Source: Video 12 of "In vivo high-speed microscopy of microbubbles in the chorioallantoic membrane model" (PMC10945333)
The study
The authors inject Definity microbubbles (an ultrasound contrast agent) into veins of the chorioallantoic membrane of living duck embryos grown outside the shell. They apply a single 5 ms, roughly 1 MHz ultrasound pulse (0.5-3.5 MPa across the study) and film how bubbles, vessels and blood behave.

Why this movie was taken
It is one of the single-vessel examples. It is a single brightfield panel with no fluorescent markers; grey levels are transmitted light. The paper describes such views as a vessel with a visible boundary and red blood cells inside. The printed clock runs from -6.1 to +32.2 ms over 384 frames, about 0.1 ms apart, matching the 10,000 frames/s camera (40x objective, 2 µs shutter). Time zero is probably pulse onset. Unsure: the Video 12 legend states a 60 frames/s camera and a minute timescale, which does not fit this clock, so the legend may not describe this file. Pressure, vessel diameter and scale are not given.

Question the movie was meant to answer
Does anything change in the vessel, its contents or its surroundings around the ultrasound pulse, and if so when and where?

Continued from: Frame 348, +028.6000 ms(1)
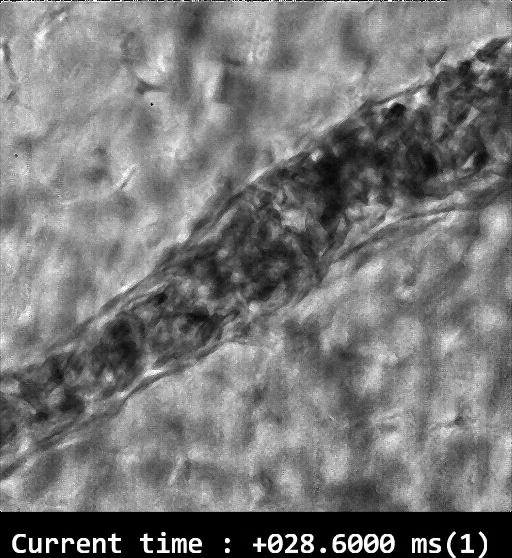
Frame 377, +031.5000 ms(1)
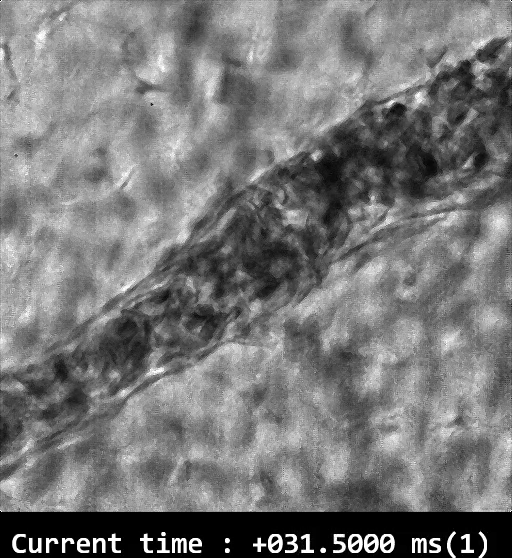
The red cells of the narrower end are still drifting toward the wider stretch more than 26 ms after the drive probably ended, now a little more slowly. The small dark cell and its neighbour at the rear advance by roughly a quarter of a cell length in 2.9 ms, about 1 mm/s or just under on the assumed cell size. That small drop continues the earlier slowing rather than standing alone. The dark mass ahead advances only slightly less, so the queue is not clearly closing up further.

From about +30.1 ms the mass also loses its solid darkness and resolves into curved, overlapping outlines, probably several red cells turning or separating in depth. That suggests its earlier darkening was at least partly overlap along the light path, rather than tight packing alone. The cluster ahead shifts slightly, while the wider stretch's cells stay nearly still.

The plasma wedge persists against the lower wall. Both walls remain continuous, with no evident escaped cells.

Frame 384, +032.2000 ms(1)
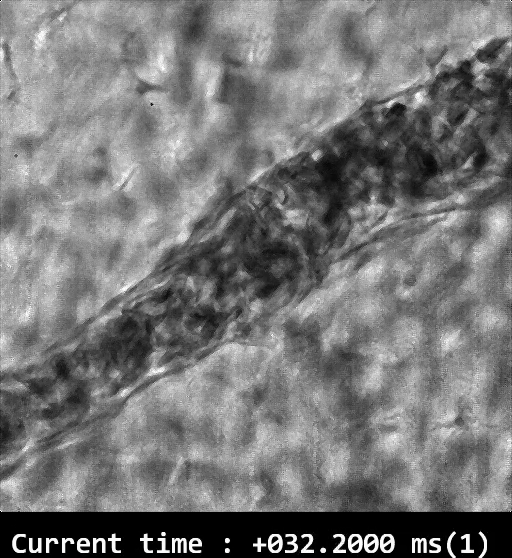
The red cells are still drifting slowly as the recording ends, about 27 ms after the drive probably stopped, though this 0.7 ms is too short to test for slowing. At just under 1 mm/s they advance some 0.6 µm, about 5% of the assumed cell length. The wider stretch, both walls and the stroma hold position apart from flicker.

Across the movie, a brief bubble event at time zero is followed by a long, fading response of blood and wall. The dark body, probably expanded microbubbles, fills the far lumen for a single frame. Blood then converges on the wider stretch from both ends, slowing from tens of mm/s to about 1 mm/s, and the upper wall there ends several micrometres farther out. Opposed streams that fade together are hard to explain by the heartbeat, so the drift is probably mainly an after-effect of the pulse, although the last slow forward motion could include returning ordinary flow. No wall gap or escaped red cells appeared; small pores or later leakage would be missed.

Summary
A thin-walled vessel of the duck chorioallantoic membrane, packed with red cells, is almost still from -6.1 to -0.1 ms. In the single frame at 0.0 ms an opaque body roughly 40 µm across, most likely one or more expanded microbubbles, fills the far part of the wider stretch and reaches past the resting wall line; it is gone by +0.1 ms. The dark blood column beside it thins, then refills from both ends. Everything stays soft until +4.9 to +5.0 ms, the probable end of the 5 ms pulse.

The two streams of red cells converge on the wider stretch, at tens of mm/s at first. In the narrower end the drift falls to 2 to 3 mm/s just after the pulse and just under 1 mm/s at the end; the opposing far-end stream nearly stops by about +20 ms. Speeds use a scale borrowed from companion movies.

The upper wall of the wider stretch lies 4 to 6 µm out, about a tenth of the width, by +5.2 ms and creeps about 2 µm farther until roughly +22 ms; the narrower end barely changes. No wall gap or escaped red cells appeared.

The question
The movie answers most of it. The vessel's contents change at 0.0 ms, starting with the dark body in the far, wider part, and the blood stays disturbed to the end. The wall changes too, mainly along the upper side of the wider stretch. The stroma softens during the pulse but stays broadly in place. Frames at -0.1, 0.0 and +0.1 ms show the event; +5.2, +14.8 and +32.2 ms show the fading drift and the wider outline. That the body is gas is inferred from its opacity, its speed and similar bodies at time zero in two companion movies. There is no bubble-free control here, and part of the event lies outside the view. Small pores, plasma leakage and later injury remain untested. The legend under this label reports a clot, dilation and reduced flow over minutes; this recording fits early dilation, but is too short to show a clot.

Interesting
1. The bubble event occupies one frame, yet blood moves for at least 32 ms. Collapse of the bubbles and recoil of the wall probably start the inflow, and slow relaxation of wall and network pressure may sustain it. I am fairly sure of the event and the decay, less of the driver. A wider, faster view with pressure or bubble-free controls would test this.

2. The wider stretch keeps widening after the sound stops while blood enters from both ends, so the inflow may be what stretches it; a wall weakened by the bubbles could yield more easily. I am fairly sure of the outline shift, though some change of focus is possible. Labelled endothelium imaged at several depths would separate these.

3. Some red cell profiles fold, darken or resolve into curved outlines as they drift. Nucleated cells may be deforming, or merely turning and overlapping; deformation is a guess. Sparse membrane and nuclear labels, followed by a haemolysis assay, would show which occurs and whether cells are damaged.

